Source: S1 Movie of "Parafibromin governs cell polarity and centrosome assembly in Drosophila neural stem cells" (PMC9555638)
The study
The authors remove or reduce Hyrax (Hyx), the Drosophila version of the human tumour suppressor Parafibromin, and test what it does in neural stem cells (neuroblasts) of the larval brain, including in their division.

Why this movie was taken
It is the control for a second movie of hyx RNAi cells. A whole-mount brain, dissected from a larva 48 h after hatching, was filmed live on a confocal microscope. The genotype is G147-GFP/+ without hyx RNAi. G147-GFP is Jupiter-GFP, a microtubule-binding protein, so the single greyscale channel shows microtubules. The text says it is expressed from its own promoter, while the caption mentions the driver insc-Gal4. One panel, 134 frames, one every 30 s. The printed clock is minutes:seconds; it starts at 00:00 and reads 06:30 on the last frame, which fits about 66.5 min in total if the clock restarts after 60 min. Scale bar 5 µm.

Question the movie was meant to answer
How do the microtubules change over time in a control neural stem cell, does the cell divide, and if so, how do the sizes of the daughter cells compare?

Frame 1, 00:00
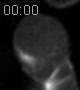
The large round cell is a neuroblast, a neural stem cell of the larval brain, and the smaller cells packed against one side are probably its recent progeny. Neuroblasts are known to divide asymmetrically: polarity proteins mark the apical cortex, one centrosome stays anchored there as an active microtubule organiser, and the spindle aligns with that axis. The cleavage furrow then forms off-centre, leaving a large self-renewing neuroblast and a small ganglion mother cell that receives the fate determinants. Jupiter-GFP coats microtubules, so it reports whether this control cell, with Hyx intact, builds a bipolar spindle and divides unequally, the baseline for the hyx RNAi cells.

At the start the neuroblast has no spindle. Its Jupiter-GFP is dim and nearly even, with no paired asters and no clearly dark nucleus. That fits interphase seen beside the nucleus, or an early stage of mitotic entry; a single optical plane could also miss a centrosome. One dense microtubule patch lies at its edge, on the side toward the small cells. This could be the neuroblast's own centrosomal array or microtubules of an adjoining daughter. In other fly neuroblasts the second, quiet centrosome matures near the basal cortex in prophase (PMC7433902), so the patch could be that centrosome. Among the small cells, microtubule bundles converge on a very bright focus, possibly a midbody remnant from earlier divisions or a centrosome-based array.

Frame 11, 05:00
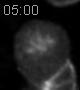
The neuroblast is probably entering mitosis: it dismantles one microtubule array and starts another in its centre, but no bipolar spindle is established yet. The dense patch on its progeny-facing side thins within about a minute and is gone by 02:30. Jupiter-GFP then rises across a broad central zone before any fibre is visible: the centre matches the periphery at 00:00, is about 20% brighter by 02:30–03:30 and 30% brighter by 04:00. By 05:00 short bundles and several foci fill this zone at about twice the peripheral level.

This order fits a nuclear envelope that becomes permeable, letting unassembled label and tubulin in, before centrosomes and chromatin nucleate new microtubules. In human cells, interphase microtubules are likewise lost as the nuclear boundary dissolves (PMC5778756). No chromosome or envelope marker confirms this here, and the foci do not clearly form two opposed poles. The alternative is that a microtubule array over the nucleus came gradually into the optical plane. The bright focus among the progeny also dims and returns over this interval, so focal drift could account for part of both changes. The patch's origin therefore remains unresolved. The progeny keep microtubules bundled along their borders, and neither a furrow nor division is visible.

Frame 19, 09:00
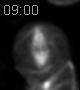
The neuroblast is in mitosis and has built a bipolar spindle within about four minutes of the first central bundles. Its scattered microtubule foci merge between 05:30 and 07:00 into an oblique, irregular array, which lengthens by 07:30 and resolves into two dense half-spindles by 08:30. Motors and crosslinkers probably gather the minus ends into poles while kinetochores capture fibres. This supports the spindle-assembly reading at 05:00 over focal drift.

By 09:00 the poles taper, and a dim band crosses the middle, probably where unlabelled chromosomes align, suggesting late prometaphase or metaphase. The spindle has also swung so that one pole faces the progeny side, as expected if cortical polarity cues pull on astral microtubules, although tilting could contribute. Faint fibres arc from the far pole along the cell's flank, and another arc lies beyond the near pole, either astral microtubules or the border with a daughter. The far half-spindle looks slightly longer, but no furrow has formed, so daughter sizes remain undetermined.

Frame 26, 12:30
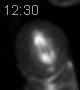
The neuroblast holds a bipolar spindle in what is probably metaphase, with no clear sign of anaphase elongation. The spindle stays about as long as before or slightly shorter, and a dim midzone crossed by fibres persists, as expected if unlabelled chromosomes sit there while the spindle checkpoint waits for kinetochore attachment. Its half-spindles brighten and resolve into discrete bundles, suggesting that kinetochore fibres are thickening. At 12:30 Jupiter-GFP is concentrated toward both poles; this could be the first moment of anaphase, but one frame cannot show it.

The spindle rocks rather than rotating steadily: it tilts by 09:30, swings back by 12:00 and tilts again by 12:30, always with one pole toward the progeny. Competing cortical dynein pulls on astral microtubules could do this. A small focus just beyond the near pole, diffuse at 11:00 and distinct at 12:30, is possibly that pole's centrosome. The arc there at 09:00 fades by 10:00, and the progeny border now lies farther out, so it was probably not that border. No furrow has formed.

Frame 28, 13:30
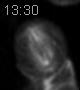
The neuroblast is probably entering anaphase, as its compact metaphase spindle loosens into a longer, wider array. At 13:00 the dense Jupiter-GFP in the half-spindles has thinned, leaving a bright cap only at the far pole. By 13:30 that cap has faded too, the poles lie roughly 15% farther apart, and fine fibres run along the sides of a dim middle. This would fit shortening kinetochore fibres while motors slide interpolar microtubules apart. The half-spindles fade unequally and at different times, so tilt or a change in optical plane could contribute, and unlabelled chromosomes cannot confirm separation.

The far pole moves closer to the cortex opposite the progeny, and faint fibres spread from it along the flank, possibly a growing aster. If that cortex is apical, this would prepare an off-centre cleavage. The focus beyond the near pole broadens into a short band, so it is less likely a simple centrosome and may be astral or cortical microtubules. The cortex shows no furrow yet.

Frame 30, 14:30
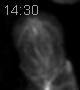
The neuroblast is now in anaphase, probably mid to late: it stretches along the spindle axis and redistributes its microtubules from half-spindles to asters and midzone. At 14:00 the half-spindles are short and set apart, the far one next to the cortex opposite the progeny, as expected if kinetochore fibres shorten while interpolar sliding separates the poles. By 14:30 both have largely dispersed, leaving a short remnant at the far end, while fibres fan from there along both flanks. This strengthens the aster reading at 13:30, and its spread fits a dominant apical centrosome, though cortical polarity is unmarked.

Thin bundles remain across the middle and toward the progeny, possibly the early central spindle, which in other cells recruits centralspindlin to position the furrow. The cell narrows, and one flank flattens inward toward its progeny-facing half, the first hint of off-centre constriction. The overall dimming could partly be a focus change. No clear two-sided furrow has formed, so daughter sizes remain undetermined.

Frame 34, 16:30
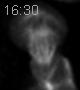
The neuroblast has begun cytokinesis, and its cleavage is clearly asymmetric. The flank opposite the older progeny notches inward by 15:30. By 16:00 both flanks are drawn in toward the progeny-facing half, while the far cortex rounds out into a bulge more than twice as wide as the prospective ganglion mother cell. Other work on fly neuroblasts shows apical cortex relaxing and expanding while basal myosin stays contractile, which probably explains this shape.

The microtubules reorganise alongside the furrow. The apical array, dense again at 15:00, gives way to longitudinal bundles, which by 16:30 form a compact, tapering central spindle running into the constriction. Its two ends are bright, and a darker zone lies beyond each, probably where unlabelled chromosomes have arrived. Centralspindlin on such bundles typically activates Rho and so contractile actomyosin. The return of apical signal suggests focus exaggerated the dispersal at 14:30. The neck remains open, so the division is unequal but unfinished.

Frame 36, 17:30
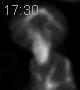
The neuroblast's furrow is closing in and squeezing the central spindle into a dense bundle. The broad, fibrous array of 16:30 narrows by roughly a third at the neck by 17:30, and its Jupiter-GFP brightens sharply. Its wide apical end thins to a slanting strand, while its basal end hardly moves. Actomyosin constriction probably packs the microtubules together; in other cells, PRC1-type crosslinkers and centralspindlin stabilise such bundles. The older progeny's borders do not brighten comparably, so a focus change alone is an unlikely cause.

The apical aster strengthens at the same time. A bright focus at the far cortex appears by 17:00, and by 17:30 it sends fibres down both flanks, as expected of an active apical centrosome retained by the neuroblast. The fibres enclose a dark zone, probably the neuroblast's chromosomes or reforming nucleus. The prospective ganglion mother cell has a smaller dark zone and only a short bundle at its distal border. The two sides remain connected, with abscission not visible.

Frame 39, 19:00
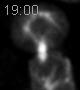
The neuroblast's furrow has closed down almost to its central spindle, and the compacted bundle is becoming midbody-like. The bundle narrows by nearly half from 17:30 to 19:00, mostly by 18:00, and its frayed apical end retracts or is drawn in while Jupiter-GFP brightens further. By 19:00 a faint waist divides it into two bright segments, possibly the antiparallel overlap, where dense crosslinking proteins can exclude microtubule labels. The segments remain joined, so abscission has not been shown.

The neuroblast's dark zone enlarges and rounds, probably as its nucleus re-forms and swells. Apical fibres now wrap this zone: those on one flank curve inward by 18:30, and by 19:00 they run through a bright focus toward the central spindle. That focus could be a bend in the bundle or a second centrosome; Jupiter-GFP alone cannot tell.

The ganglion mother cell loses its short distal bundle by 18:00 and builds no comparable array. The neuroblast is roughly 2.5 times as wide, confirming markedly unequal daughters.

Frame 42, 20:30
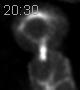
The neuroblast is probably rebuilding its interphase nucleus while its apical microtubule array strengthens. Its dark zone rounds up and widens by about a fifth between 19:00 and 20:30, as expected if nuclear import swells the re-formed nucleus. Jupiter-GFP over this zone gathers into a bright, continuous apical cap, consistent with the retained apical centrosome staying active. The flank focus is pushed or pulled outward, dims, and by 20:30 is a streak continuous with the cap, with only a faint link to the midbody. That favours a bundle bending around the growing nucleus, though a centrosome leaving the plane remains possible.

The ganglion mother cell's dark zone also rounds and expands, while its microtubules stay sparse and mostly peripheral.

The intercellular bundle narrows further and its dense part shortens from the neuroblast side, leaving a dimmer tail, probably as microtubules outside the crosslinked overlap disassemble. Its waist is clear at 19:30, almost lost at 20:00, and back at 20:30, when the bundle again narrows between two lobes. A waist that returns in the same place supports a midbody-like overlap zone, where packed crosslinkers exclude the label, though the core is bright enough to hide its true depth. The bundle remains continuous, with no abscission visible.

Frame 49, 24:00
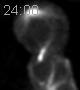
The neuroblast is settling into interphase, concentrating its microtubules at a single apical organising site. The broad Jupiter-GFP cap gathers into a compact, very bright focus by 23:00, which persists to 24:00 with fibres spreading from it along the cortex and around the nucleus. The clock overlaps this focus, but its glow extends beyond the digits. This fits the retained apical centrosome continuing to nucleate microtubules. The separate flank streak fades by 23:00, more like a transient bundle than a stable second centrosome, though a focus change remains possible. The probable nucleus lengthens toward the ganglion mother cell, consistent with continued growth.

The intercellular bundle thins by about a quarter and dims, probably as microtubules outside its crosslinked core disassemble. It tilts intermittently and is clearly oblique from 23:00, its thin tail skirting the neuroblast nucleus, which may be displacing it. The ganglion mother cell stays small, with microtubules mainly along its borders. The bundle remains continuous, so abscission is still not shown.

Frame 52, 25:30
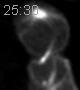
The neuroblast continues into interphase, tightening its microtubule organisation around one apical site while its nucleus probably keeps growing. The broad apical streak condenses into a compact, brighter focus that shifts slightly along the cortex by 25:30. Fibres fan from it down one flank and over the nucleus, as expected if the retained centrosome keeps nucleating microtubules. The dark nuclear zone now fills more of the cell's progeny-facing half, though a change in optical plane could exaggerate this.

The intercellular bundle tilts a further 15–20° and dims, most clearly in its neuroblast half, leaving its densest part at the ganglion mother cell end. Microtubules outside the crosslinked core are probably disassembling, and the swelling nucleus may be pushing the bundle aside. It remains continuous, so abscission is still not shown.

The ganglion mother cell stays much smaller. A small focus at its distal border becomes more distinct by 25:00, possibly its own, weaker centrosome, although it lies close to neighbouring progeny.

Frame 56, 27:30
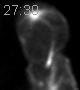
The neuroblast's progeny-facing half extends against its daughter as the midbody-like bundle shifts to one side of their interface. From 26:00 to 27:30 the bundle swings about 20° back toward the division axis, and its dense end moves to the border between the ganglion mother cell and the older progeny. The neuroblast's dark zone reaches further toward the daughter, so nuclear growth or cortical relaxation could be pushing the bundle aside, although cell rotation or a focus change could contribute. The bundle keeps its length and brightness, so the dimming noted at 25:30 has not continued. It remains continuous, so abscission is not shown.

The apical organising site slides along the cortex away from the older progeny, stretches briefly into a streak, then compacts by 27:30 with a fibre arching over the probable nucleus. A faint flank spot appears from 26:30, possibly a cortical bundle end or a second centrosome. The ganglion mother cell's distal focus persists and stands further from the neighbouring bundles, strengthening the case for its own weak centrosome.

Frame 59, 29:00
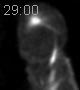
The neuroblast is in interphase with one dominant apical organising site, which now sits closer to its probable nucleus. The bright Jupiter-GFP focus moves inward by roughly a tenth of the cell's width, mostly after 28:00, while staying compact. A fibre running from it over the nucleus straightens toward the flank where the midbody-like bundle lies. Dynein or linker proteins at the nuclear envelope could draw the centrosome inward, although cell rotation or a tilted optical plane could look the same.

The neuroblast's progeny-facing half rounds out and widens, and its dark zone becomes rounder, so the extension noted at 27:30 was partly transient. The intercellular bundle is displaced further toward that flank with little change in tilt or brightness, and abscission is still not shown.

The opposite flank's spot spreads along the cortex and fades, favouring cortical microtubules over a second centrosome. The ganglion mother cell's distal focus also blurs into a faint streak, weakening the case for its own centrosome.

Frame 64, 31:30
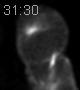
The neuroblast stays in interphase with a single apical organising site, which now lies against its probable nucleus and about a fifth of the cell's width deeper than at 29:00. The Jupiter-GFP focus blurs and dims until 30:30, then sharpens into a short streak along the nuclear edge as it moves inward, fastest after 30:00. The dark zone's apical edge retreats with it, so the centrosome and nucleus are probably moving together, by nuclear coupling or slow cell rotation. A changing optical plane probably explains part of the dimming.

The intercellular bundle loses its thin tail on the neuroblast side by 30:00, and its dense part then shortens. Its neuroblast end bends toward the cell-border cleft from 30:30. Microtubules outside the crosslinked core are probably still disassembling. The core persists at the interface, so abscission is not shown.

The ganglion mother cell's distal focus returns from 30:00, so its blurring at 29:00 was weak evidence against a centrosome, though it still lies near neighbouring borders.

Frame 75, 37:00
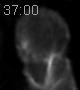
The neuroblast's single microtubule organiser leaves its apical position and travels around the probable nucleus toward the progeny side. Its Jupiter-GFP is bright until 34:30, with a long fibre arching over the nucleus by 33:30 and a fainter one down the near flank. The focus then dims and splits loosely by 35:00, and by 37:00 is a weak patch low on that flank. The dark zone meanwhile expands apically as diffuse microtubules fill the cytoplasm next to the ganglion mother cell. The two therefore move in opposite directions, against the simple joint movement suggested at 31:30. Dynein sliding the centrosome around the nucleus, or cell rotation, could explain this. The dimming may reflect weaker nucleation or the centrosome leaving the optical plane.

A thin line of microtubules now spans the whole interface between neuroblast and ganglion mother cell, distinct by 32:30 and kept until about 36:30, running from the intercellular bundle to the opposite flank. The two cells have probably lined their new shared border with cortical microtubules. The bundle outlasts the dimming of the organiser: its core is still about 85% as bright at 36:30 as at 32:00, although from 36:00 it lengthens along the ganglion mother cell's border, and only at 37:00 does it begin to fade. This could be the start of midbody disassembly or drift out of plane, so abscission is still unproven. The ganglion mother cell's distal focus merges into a continuous border, weakening the case for its own centrosome.

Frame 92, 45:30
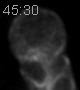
The neuroblast stays in interphase, but its microtubules are now organised mainly on the progeny-facing side, between the probable nucleus and the ganglion mother cell. The flank focus breaks into scattered patches by 38:30–40:00, and from 42:30 Jupiter-GFP concentrates near the cell interface. By 44:00 fibres spread from there around the nucleus, and by 45:30 they soften into a diffuse array around a small bright spot. The original organiser may have completed its move basally, but the focus cannot be followed continuously. The spot could instead be the second centrosome, which in other work is usually inactive in interphase (PMC7433902), or a midbody remnant: the bundle's tip stays bright at the interface until 41:30, close to where the array then forms. In other work the active centrosome usually stays apical through interphase, with detachment seen in 4 of 68 control neuroblasts (PMC6138640), so cell rotation or a shift in optical plane remains plausible. A similar patch faced the progeny at 00:00, so this may be a recurring arrangement.

The ganglion mother cell remains about half as wide as the neuroblast, with a dark, microtubule-poor interior. The line along its border with older progeny loses its bright core at 38:00–38:30 and widens, which fits midbody disassembly but does not prove abscission.

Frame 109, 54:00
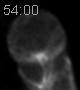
The interphase neuroblast strengthens a single microtubule organiser on its progeny-facing side, close to its probable nucleus. The patch there brightens by 47:00, turns diffuse at 48:30, then condenses by 50:00 into a compact focus set inward from the ganglion mother cell interface. As it does so it travels about a fifth of the cell's width toward the cleft with the older progeny, between 46:30 and 50:30, and then drifts part of the way back. It is brightest at 53:00–53:30 as a streak beside the dark zone, and by 54:00 is a broader patch with a short arm toward the cleft between the small cells. Its mobility, its place beside the nucleus and its renewed brightness favour a centrosome-based array. A midbody remnant is less likely but not excluded, since neuroblasts sometimes internalise the midbody (PMC6138640), and drift through the optical plane could explain part of the fluctuation. Motors pulling on its microtubules probably move it.

The arrangement now resembles the progeny-facing patch at 00:00, supporting that patch as the neuroblast's own array. No opposed second aster or spindle is visible, so mitotic entry is not shown.

The neuroblast's section has widened by roughly 10% since 37:00, as if the cell is regrowing after division, although a plane nearer its equator would look the same. The ganglion mother cell remains about half as wide. Its distal corner brightens from 51:00, possibly a centrosome or converging border bundles.

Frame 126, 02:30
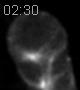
The neuroblast remains in interphase about 62.5 minutes into the movie (the clock has restarted), still maintaining one dominant microtubule organiser between its probable nucleus and the ganglion mother cell. The array fluctuates between a compact focus and a short bar. It barely changes position until about 00:30, then shifts along the interface, away from the cleft with the older progeny, by roughly 10% of the cell's width by 02:00. Fibres extend from it around the dark nuclear zone by 58:00 and are clear again at 02:30, supporting a centrosome-based array rather than a midbody remnant. Dynein pulling or cell rotation could move it. No opposed aster or spindle appears, so a second mitosis has not begun.

The ganglion mother cell remains much smaller. At its distal corner, Jupiter-GFP gathers into a compact focus by 57:00, which persists and is about as bright at 02:30, where bundles along neighbouring borders converge. These bundles probably stabilise the small cells' borders; their focus could be a centrosome or old midbody, and its owner is unclear.

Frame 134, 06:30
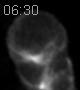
The neuroblast ends the movie, about 66.5 minutes in, still in interphase with one dominant microtubule organiser between its probable nucleus and the ganglion mother cell. The array flattens into a bar by 04:00, is dimmest at 04:30 and loosens into two unequal patches by 05:00, then condenses by 06:30 into a bright focus with arms cupping the dark zone. One fibre bundle, clearest at 05:00–06:00, skirts the nucleus toward the older-progeny flank. Microtubule turnover and motor pulling on a centrosome probably drive this remodelling, though focal drift could contribute. The drift along the interface noted at 02:30 does not continue. The two patches never form opposed asters, so a second mitosis has not begun.

The distal focus by the ganglion mother cell persists, while its border with older progeny becomes more diffuse, possibly through defocus. Overall, this control neuroblast divided once, its furrow visible from about 15:30, leaving a daughter about half its width. Abscission remains unproven.

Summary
This control neuroblast completes one round of spindle assembly and unequal cleavage, then returns to interphase. It starts with a microtubule patch facing its progeny, which disappears by 02:30 as Jupiter-GFP begins to rise across the cell's centre, probably because the nuclear envelope becomes permeable. Scattered microtubules fill the centre at 05:00 and become a bipolar spindle by 08:30, probably through motors focusing the poles and kinetochores capturing fibres. The spindle rocks but keeps one pole toward the progeny. Anaphase probably begins around 13:00–13:30, and the cell elongates by 14:30. A furrow appears at 15:30, displaced toward the progeny, and compacts the central spindle into a midbody-like bundle by 19:00. The apical array strengthens from 17:00 as the nucleus probably re-forms, and becomes one bright organiser by 23:00–24:00. This organiser moves inward by 31:30 and weakens by 37:00. A microtubule line spans the daughters' interface from about 32:30 to 36:30, and the bundle fades at 37:00–38:30. From 42:30 to the end (66.5 min, clock 06:30), the main array again faces the progeny, with no second mitosis.

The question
The movie answers clearly that the neuroblast divides, and does so unequally. Jupiter-GFP shows the sequence: a progeny-facing patch (00:00), bipolar spindle (08:30–12:30), anaphase asters and midzone (14:30), compacted central spindle (17:30–19:00), then a single interphase organiser. Asymmetry is visible from 16:00 and clear at 19:00 and 24:00. The smaller daughter, presumably the ganglion mother cell, is 0.4–0.5 times as wide as the neuroblast, with about a sixth of its section area at 22:30–31:30, and is still about half as wide at 06:30. The answer is partial on three points: volumes cannot be measured in one plane, anaphase timing is inferred without a chromosome marker, and abscission is not shown. One cell also cannot show how variable control divisions are.

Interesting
1. The neuroblast's dominant organiser is apical at 24:00, deeper at 31:30 and progeny-facing at 06:30, as at 00:00. In other work the active centrosome usually stays apical, detaching in only 4 of 68 control neuroblasts (PMC6138640). This could be such a detachment, cell rotation or a switch to the second centrosome. Confidence in the changed position is high, but in migration low, since the focus is lost around 38:00–42:30. Three-dimensional imaging with centriole and apical cortex markers would separate these.

2. The midbody-like bundle loses its neuroblast-side tail first and shifts to one side of the interface by 31:30. The growing nucleus may push it, and the two daughters may dismantle it unequally. Confidence is moderate for the shift and low for the cause. Midbody, membrane and nuclear markers, with laser cutting of the bundle, could test this.

3. Border microtubules of the small cells converge on a bright focus at 00:00, 14:30 and 06:30. It could be old midbodies linking sisters, or a centrosome. Confidence is moderate that a focus recurs, but low that it is the same structure. Midbody and centriole markers, plus dye-transfer tests, would identify it.

